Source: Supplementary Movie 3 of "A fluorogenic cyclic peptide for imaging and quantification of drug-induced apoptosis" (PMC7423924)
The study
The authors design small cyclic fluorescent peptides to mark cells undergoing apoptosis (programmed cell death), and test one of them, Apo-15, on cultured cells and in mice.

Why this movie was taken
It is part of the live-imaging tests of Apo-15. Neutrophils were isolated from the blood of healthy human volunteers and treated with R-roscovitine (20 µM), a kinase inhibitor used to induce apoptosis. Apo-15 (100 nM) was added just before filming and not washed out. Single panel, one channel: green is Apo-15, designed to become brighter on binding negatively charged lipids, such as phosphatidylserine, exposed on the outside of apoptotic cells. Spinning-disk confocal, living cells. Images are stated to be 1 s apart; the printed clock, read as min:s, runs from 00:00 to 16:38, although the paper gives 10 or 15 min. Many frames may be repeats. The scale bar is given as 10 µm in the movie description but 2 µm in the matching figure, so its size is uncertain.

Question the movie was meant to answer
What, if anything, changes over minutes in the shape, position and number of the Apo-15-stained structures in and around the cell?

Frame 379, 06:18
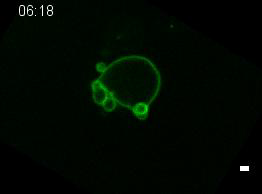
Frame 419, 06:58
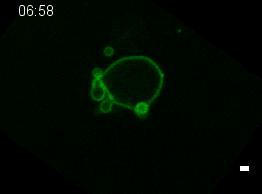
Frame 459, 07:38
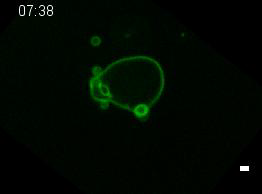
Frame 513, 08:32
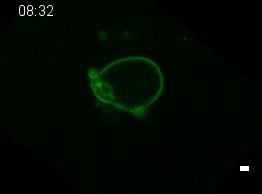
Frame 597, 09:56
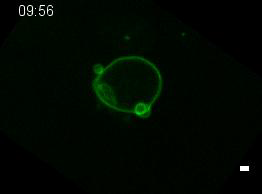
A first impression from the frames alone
Contact membranes separate into a stained inner loop as the vesicle and cell become one outline. Just after the small vesicle opens, the paired membranes between cell and large vesicle part into a loop. It grows to about 3 by 3.5 µm by 08:32, the large vesicle is reduced to a crescent, and the loop then becomes a hazy patch while the outer contour smooths. Rim fusion in yeast vacuoles is known to trap contact membrane internally. A similar geometry here could leave a phosphatidylserine-bearing, medium-filled compartment inside an apoptotic cell. A fold or a vesicle rolling over the cell would look alike.

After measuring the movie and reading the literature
Pocket widens between dying cell and attached vesicle
In one dying human neutrophil, a small dark-centred stained loop, already present between the cell and vesicles stuck to it, widens over about two minutes and comes to lie inside their joint outline; the movie cannot show whether it is sealed or whether the large vesicle opened into the cell.

What cannot be tested comes first. One optical plane, one stain and one cell cannot show whether the loop is sealed, what fills it, or whether contents mixed. The account rests on 1 event in 1 movie.

A dying neutrophil carries a cluster of Apo-15-stained vesicles. The first reader saw membranes between the cell and the largest vesicle part into an inner loop just after a smaller vesicle opened, and compared it with yeast vacuole fusion, where contact membrane is left inside.

The loop is real: a walled, dark-centred basin appears in 28 of 29 frames at 449-505 and 17 of 20 at 507-545, without any frame jump. But it does not begin at 425. It is already present in 17 of 21 frames at 381-421, where the cell and both vesicles meet, and its centre darkens beforehand. It is also smaller than stated, about 2.4 µm across at 513.

The small vesicle changes within 2 s: its ring disappears and the cell's cross-section gains about 140 px². Fusion is the simplest reading, but a blob stays at the site, so movement out of focus remains possible.

The large vesicle spreads beneath the loop and thins to a crescent. At 477-505, in 15 of 15 frames, its barrier to the cell is no lower than the free cell rim. At 507-597 the barrier beneath the loop is below rim level in 12 of 46 frames, so later opening is undecided. The shared outline alone does not show fusion.

Wall brightness gave mixed results. The contact was about twice as bright as the free rim and the loop-cell wall near one membrane in its middle rows, as expected if paired membranes parted. Yet the loop-vesicle wall stayed brighter than one membrane until about 507, as a separate vesicle would give, and later values below one show that focus or tilt interferes.

A widening gap remains my best reading, at about 50%; a separate vesicle is the main rival. An inner patch is still visible at 821, so its membrane had not visibly been absorbed by then in this cell.

The paper reports vesicle reintegration and its 13 min panel shows a lens-shaped inner structure without comment; no other opened figure or supplement legend shows this time-lapse. The nearest opened paper establishes internal fragments in yeast vacuoles. Searches found no match in apoptotic cells, weak evidence of absence. The other movies, one BL-2 field at 30 s, cannot test it.

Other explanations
1. A separate vesicle (a fourth one, or S displaced) above, below or inside the cell outline, about 25%. For: the loop-L wall stays above one membrane until 505, as two touching vesicles would give; many vesicles drift through focus; a blob remains at the S site; the bright lower-right vesicle also comes to overlap the outline; late haze resembles membrane seen face-on. Against: the loop grows in place from the junction over 17/21 earlier frames; the loop-cell wall is near one membrane at y=88-90.

2. Fusion of L with the cell, leaving a sealed internal compartment (first reader; yeast vacuole geometry), about 15%. For: abrupt S change, smooth joint outline, persistent inner patch, weak partition after 507 in 12/46 frames. Against: 0/15 frames open at 477-505, when the loop is already inside the outline; the gap predates the opening; sealing is untestable in one plane.

3. Registration or compression artefact, under 5%. No frame jump; basin found in 28/29 frames at 449-505.

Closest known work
PMC6299085 (opened), nearest: yeast vacuoles fuse at a ring around their contact and the encircled membrane is cut out as an internal fragment; it cites Wang et al. 2002, not opened. Same: contact membranes end up inside a joint outline. Differs: fusion and internalisation are established there; here L is not shown to fuse and the gap predates the opening. Left as new: one example, in a dying neutrophil, of a gap beside attached vesicles widening as one vesicle opens.

PMC7423924 (source, opened): reports vesicle reintegration in this movie, not the loop.

PMC4167692 (opened): cell-giant vesicle electrofusion; no trapped contact membrane in the passages read.

PMC12401683 (opened): apoptotic bodies and NINJ1; my terms had no match.

PMC11365115 (abstract only): simulated pores form preferentially at the rim of a hemifusion diaphragm.

PMC4490561 (abstract only): release of apoptotic bodies from beaded protrusions, the opposite direction.

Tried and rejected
- Wall brightness as proof of single membranes: a few rows and frames looked clean, but all frames and five rows gave mixed results, so it is now only weak support.
- "L never opens through 597": narrowed to 505 after counting all frames.
- Brightness inside the loop as a test for medium: loop 45-60, L and S 30-45, cell about 14, outside 5-9; out-of-focus membrane makes all small bodies hazy.
- Automatic whole-cell basins fragment in flat regions; fixed markers used, but these gave unstable loop areas after 423 (14-16 px²) and were not used for growth.
- Basins at 601-699 (14/50): no clear rim, not counted as the loop.
- Barrier values before 421 leak around vesicle ends; only site-specific ones used.

